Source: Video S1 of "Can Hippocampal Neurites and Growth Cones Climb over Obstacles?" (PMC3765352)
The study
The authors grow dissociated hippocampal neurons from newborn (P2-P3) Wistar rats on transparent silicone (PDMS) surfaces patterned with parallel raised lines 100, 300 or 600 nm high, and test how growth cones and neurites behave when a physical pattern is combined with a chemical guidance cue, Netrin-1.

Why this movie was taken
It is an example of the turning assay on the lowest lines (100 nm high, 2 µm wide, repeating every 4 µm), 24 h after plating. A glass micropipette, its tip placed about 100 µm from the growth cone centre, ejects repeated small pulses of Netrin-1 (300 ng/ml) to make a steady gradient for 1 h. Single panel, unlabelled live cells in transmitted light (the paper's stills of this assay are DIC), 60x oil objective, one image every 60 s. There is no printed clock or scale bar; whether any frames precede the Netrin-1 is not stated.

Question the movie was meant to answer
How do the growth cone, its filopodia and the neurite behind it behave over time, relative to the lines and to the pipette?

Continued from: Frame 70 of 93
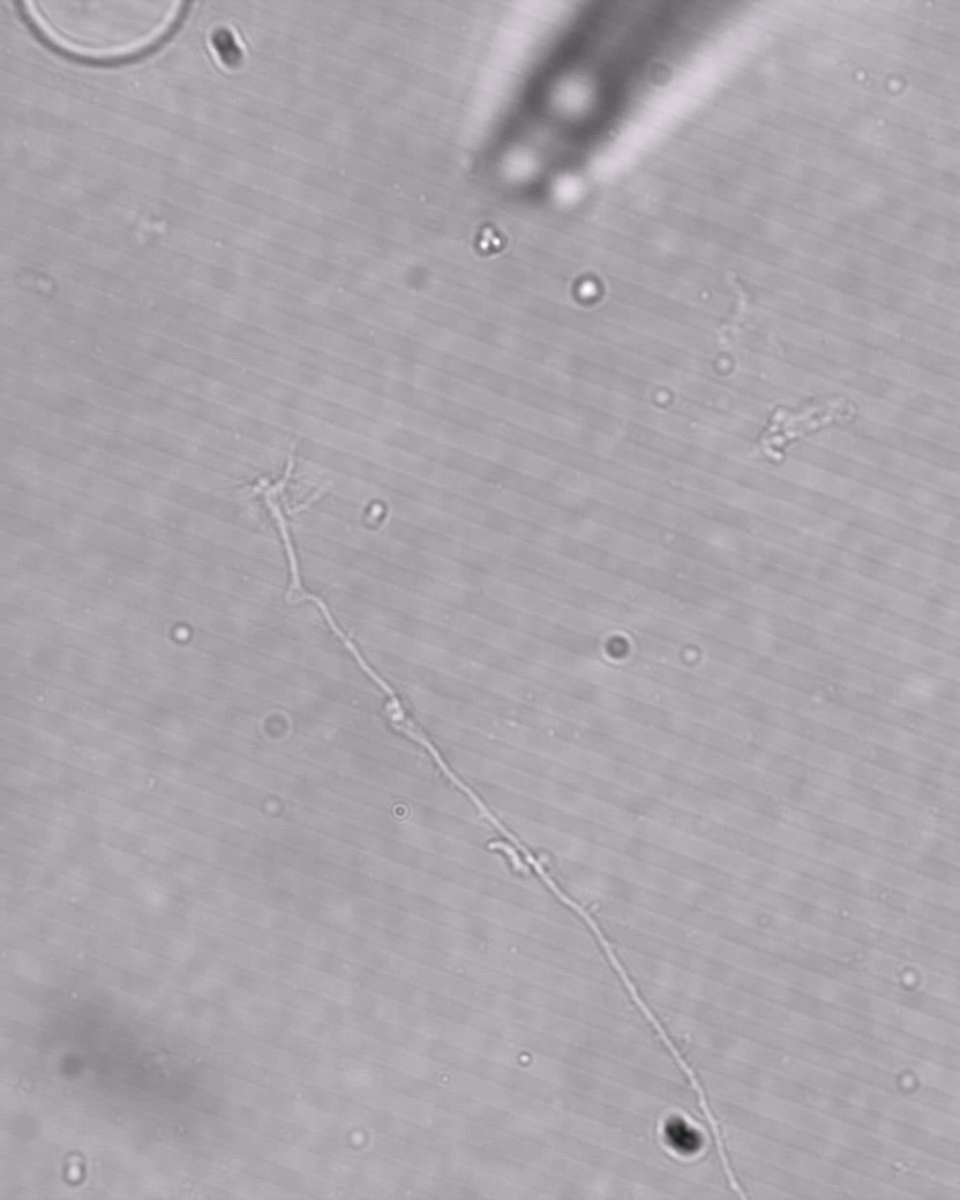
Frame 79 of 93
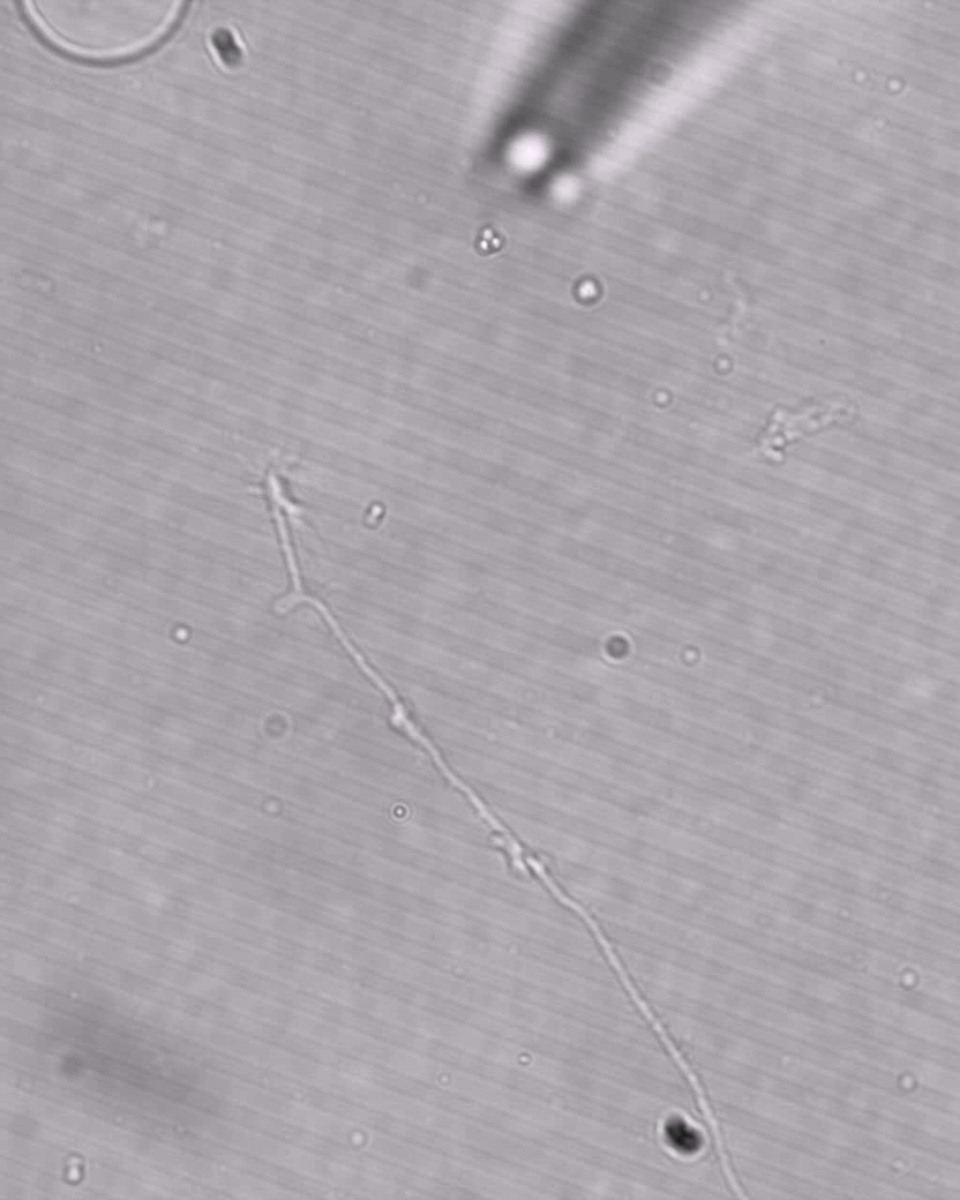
The growth cone keeps searching while the neurite behind it holds its new direction. The fan that was fuller on the pipette side is replaced within a minute by filopodia reaching forward and to both sides. The cone then shrinks to a compact head with short spikes, mostly facing away from the pipette. It next throws out a cross, one long filopodium ahead over the ridges and others sideways, but by the next new image these are short again, with a thick flap trailing back on the pipette side. Actin is probably turning over fast without lasting adhesion, and the hub gains essentially no ground.

The pipette-side bias was therefore transient. The roughly 25° bend persists, and the segment beyond it now looks straighter, perhaps under tension between cone and bend. The bump on the bend's outer side has grown into a blunt, rounded process nearly 3 µm long, pointing away from the pipette, so a living side protrusion now fits better than leftover membrane.

The hooked projection farther back has moved at most about half a micrometre toward the shaft, which living membrane or attached material could both do. Rounded inclusions in the pipette tip rearrange, so Netrin-1 delivery may not have been constant.

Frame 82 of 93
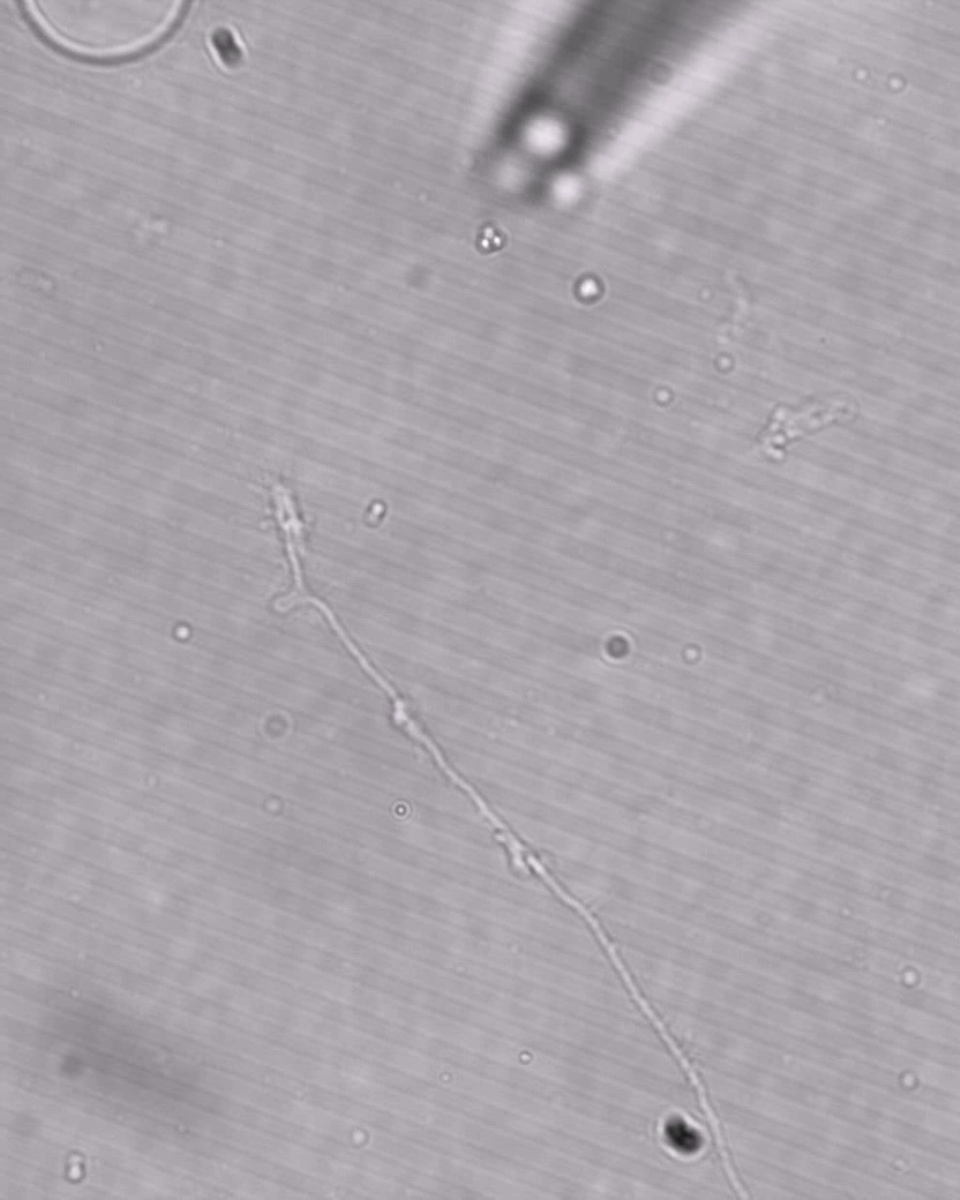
The growth cone briefly spreads a broad sheet on its Netrin-1 side, then folds it away without turning. The trailing flap first lengthens back along the neurite as fine processes. Within the next minute it becomes a triangular veil beside the shaft, enclosing a small gap. This is probably a lamellipodium spreading between filopodia, or neighbouring processes joining at their ends. A minute later it is gone, leaving a narrow, elongated cone with short spikes on both sides.

Branched actin assembly could have driven the spreading, with weak adhesion then letting actin flow and myosin pull it in. The veil was on the side favoured by Netrin-1 but grew out behind the leading edge, so it is weak evidence of attraction. The cone's thickest part ends a few micrometres farther back, while fine spikes still reach near the old front, suggesting core retraction rather than full collapse.

The bend, its outer stub and the older shaft hold their positions across the ridges, so the instability is confined to the cone. Inclusions in the pipette tip rearrange again, keeping steady delivery in doubt.

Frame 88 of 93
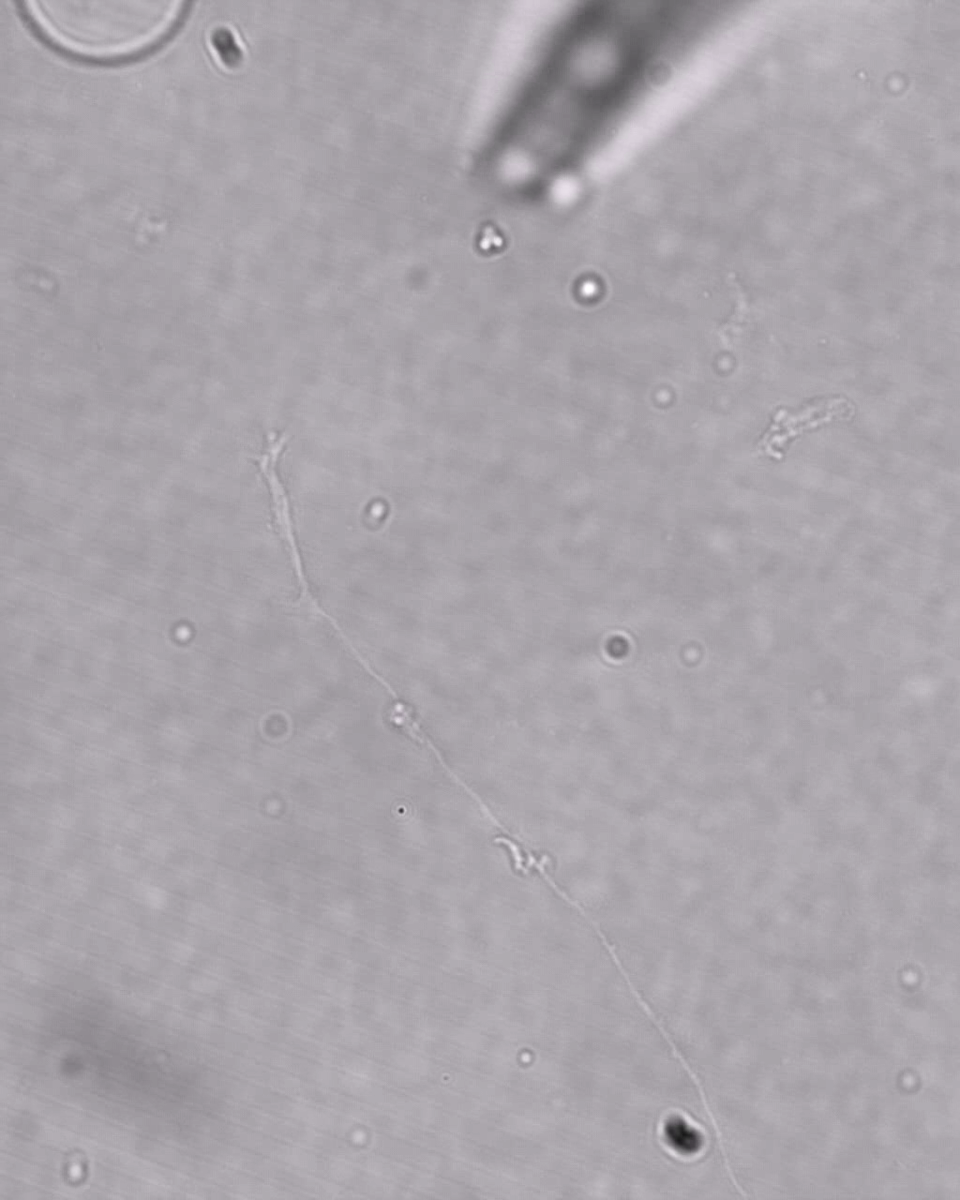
The growth cone is extending again, still without turning to the pipette. Its narrow body first lengthens over about three minutes behind fine leading spikes. The tip then hooks briefly toward Netrin-1, splits into several processes, and ends as a small fork roughly 4 µm beyond the previous front. Behind it, a smoother, tapered region replaces much of the spiky body. Front adhesions probably held while cone contents moved forward and side protrusions withdrew, although refocusing away from the ridges exaggerates the smoothing.

The hook lasted only about a minute, and the final prongs point to both sides. The new stretch keeps the earlier roughly 25° bend, crossing the ridges and still aimed well away from the pipette, so neither cue captures this advance.

At the bend, the corner slides 1-2 µm toward the pipette side while the tip of the outer side process stays put. The process is thereby drawn out to about 3.5 µm, which suggests that its tip is stuck to the substrate. It then fades with the focus change, so its state at the end is uncertain.

The shaft's apparent thinning is optical. The swelling and hooked projection stay distinct while it fades, suggesting that they rise above it; this leaves attached material possible for both.

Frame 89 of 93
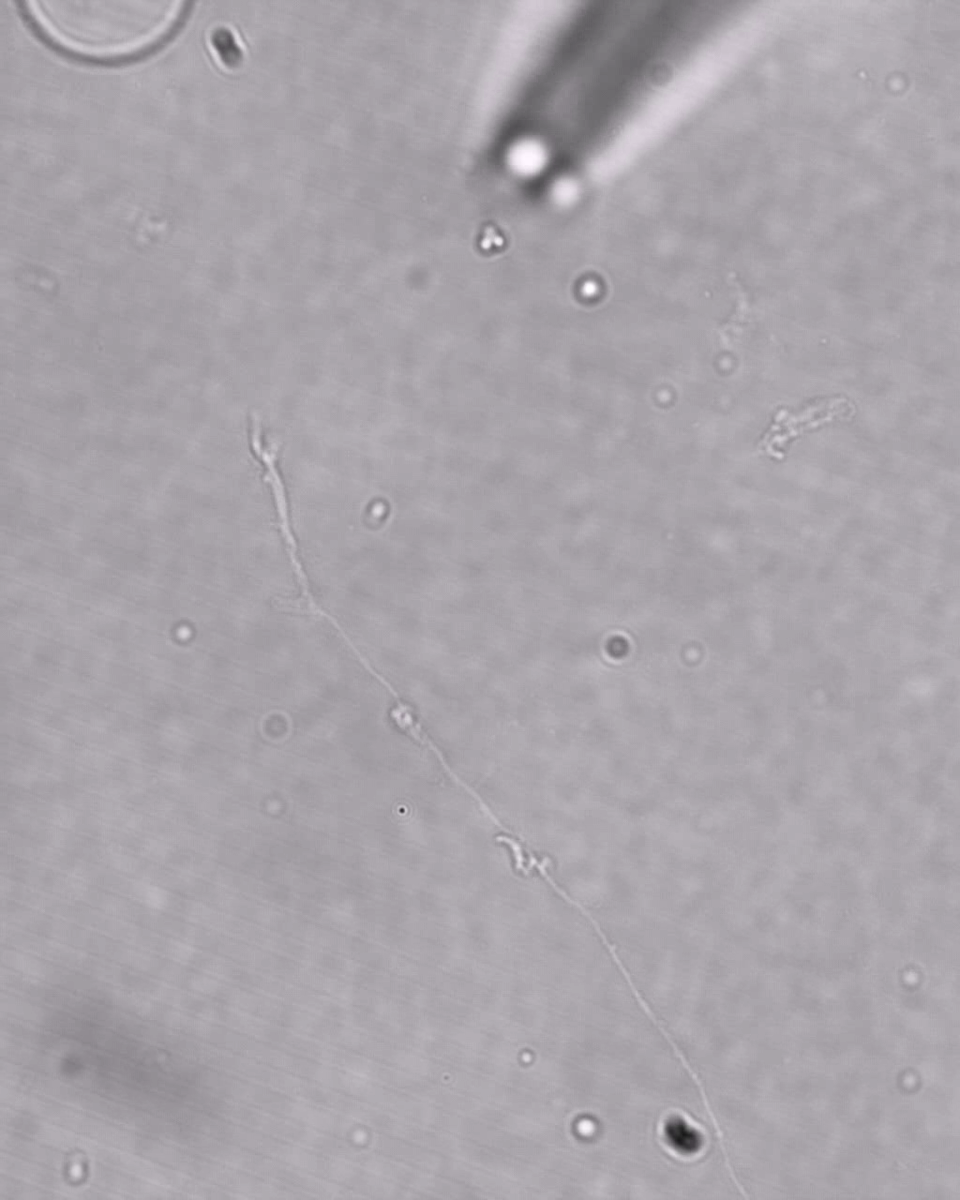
The growth cone's symmetrical fork has become lopsided, with the prong facing away from Netrin-1 taking the lead. This prong now reaches about 5 µm from the fork's base, moving the front roughly 2 µm forward, while the pipette-side prong shrinks to a short, ragged remnant. Actin assembly probably continued in one bundle while the other was pulled in or folded back. The base of the fork has barely moved, so the cone's core has not followed and this is still a probe rather than new neurite.

The leading prong crosses the ridges steeply and points away from the source, so neither cue predicts this choice. One such minute does not show repulsion, since earlier leans to either side were quickly lost.

The side process on the outer side of the bend is visible again, so its fading was probably optical rather than withdrawal. The older neurite keeps its course, and pipette inclusions shift once more.

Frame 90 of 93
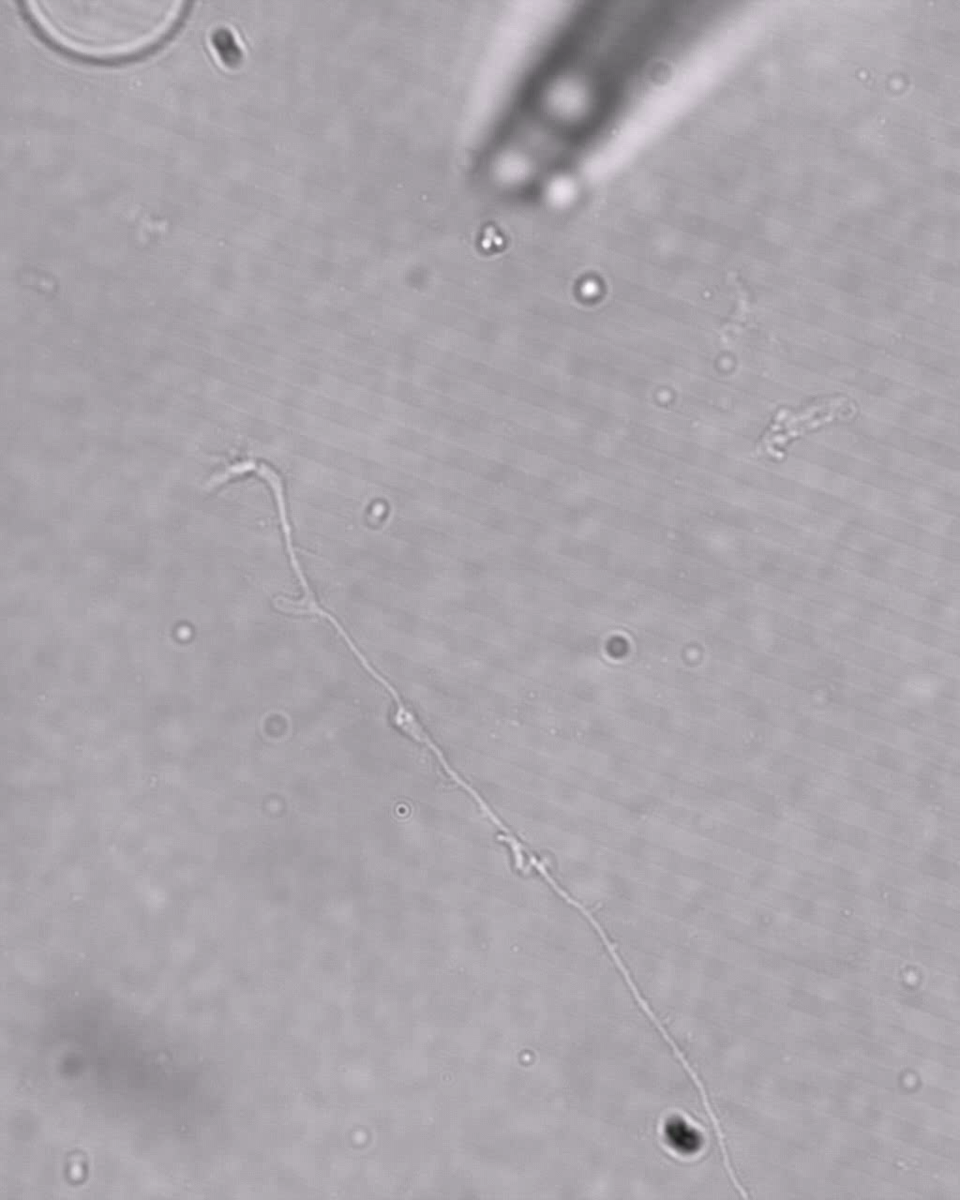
The growth cone has swung sharply away from Netrin-1, so the end of the neurite now curves almost at right angles to the segment behind it. The bent part is about 6-7 µm long, close to the combined length of the distal neurite and leading prong a minute ago, while the front has lost roughly 5 µm of forward reach. That favours existing neurite folding over sideways rather than new growth. Forward adhesions probably let go while filopodia on the far side held and pulled, and small spikes still fringe the bent tip.

The cone points away from the source, which fits repulsion, but a single abrupt swing is equally explained by lost adhesion. A push from pipette flow is less likely, since particles nearer the tip did not move, though they may be stuck down. The new heading lies closer to the ridges but does not follow them.

The neurite behind keeps its earlier bend and route. The outer side process there is now distinct and blunt, about 4 µm long, supporting a living protrusion, although refocusing sharpens it.

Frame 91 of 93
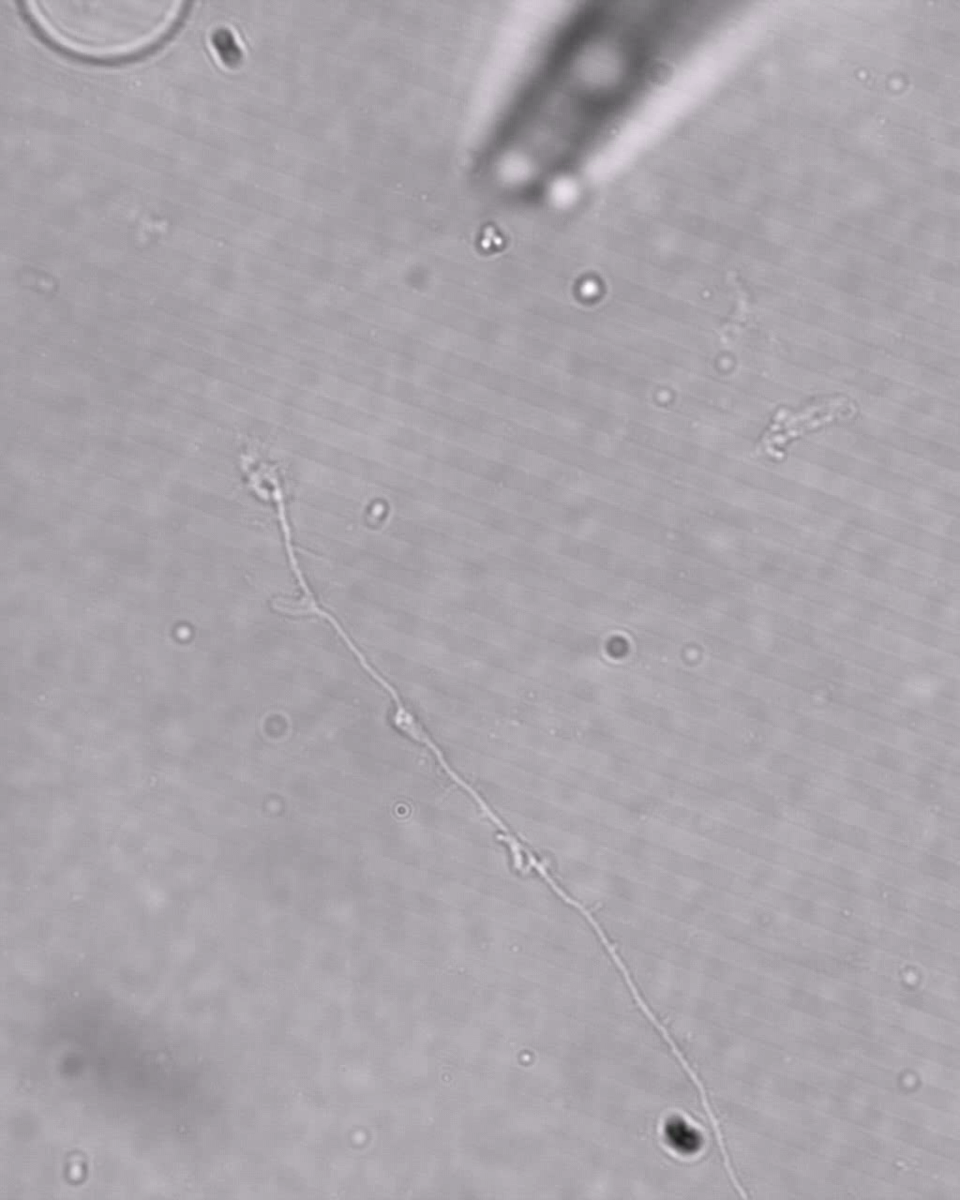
The growth cone has lost its right-angle hook and gathered into a compact, lumpy head on the end of the neurite. The far end of the hook has withdrawn about 4 µm toward the neurite, while forward reach is nearly unchanged. The smooth tip is replaced by irregular lobes around small gaps, with short spikes ahead and on the side away from Netrin-1. Adhesions at the hook's end probably released and tension pulled the slack in. The gaps could lie between ruffled or folded membrane, or be vacuoles.

Because the swing lasted only about a minute, it now looks more like lost anchorage than a repulsive turn. The head still leans slightly away from the pipette, so attraction gains no support either.

A fine filopodium on the pipette side of the distal neurite persists and looks longer, lying nearly along the ridges, but the neurite itself does not follow it. The earlier bend, its outer side process and the older shaft hold their places, so the reorganisation is confined to the tip.

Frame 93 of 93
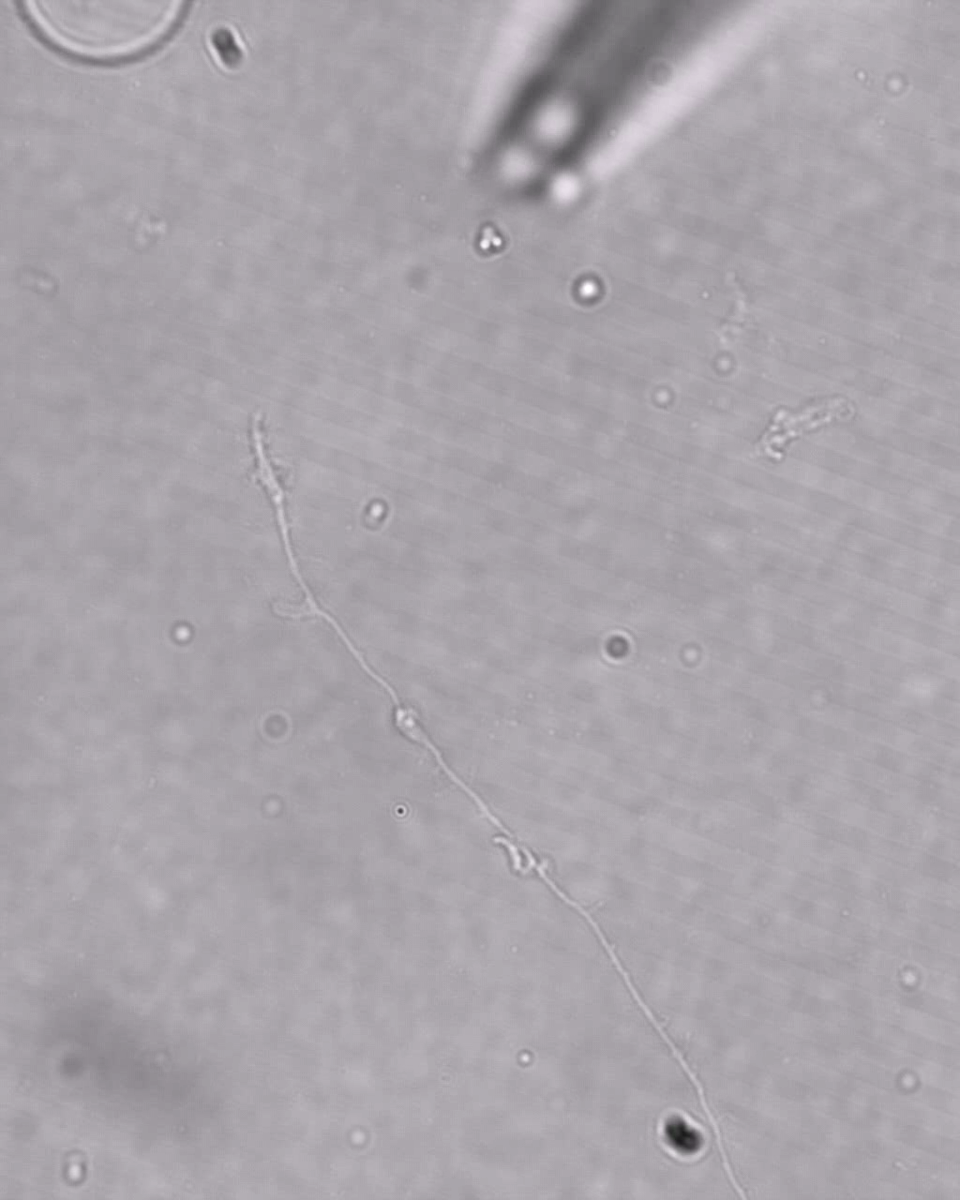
The growth cone ends the movie by reopening its folded head into a narrow forward front. In the first minute, the lumpy lobes straighten into a spiky process with short branches on both sides, while its hub stays put. In the next, those side branches shorten and the tip gains about 2 µm. The speed suggests that slack membrane unfolded first, with actin assembly and fresh adhesion probably then carrying the tip forward. The unmoved hub means this is a probe, not yet new neurite, although refocusing may sharpen the thin tip.

The quick return to the former heading further weakens repulsion as the cause of the hook. The pipette-side filopodium along the ridges has faded to a bare trace, perhaps partly through focus, without steering the shaft.

Overall, the neurite has kept crossing the 100 nm ridges, and its one lasting bend, roughly 20-25°, is toward Netrin-1 but about 45° short of the source. The process on the bend's outer side remains about 4 µm long. The bend fits weak attraction or chance. Without a control, and with pipette inclusions still shifting, this cell alone cannot decide.

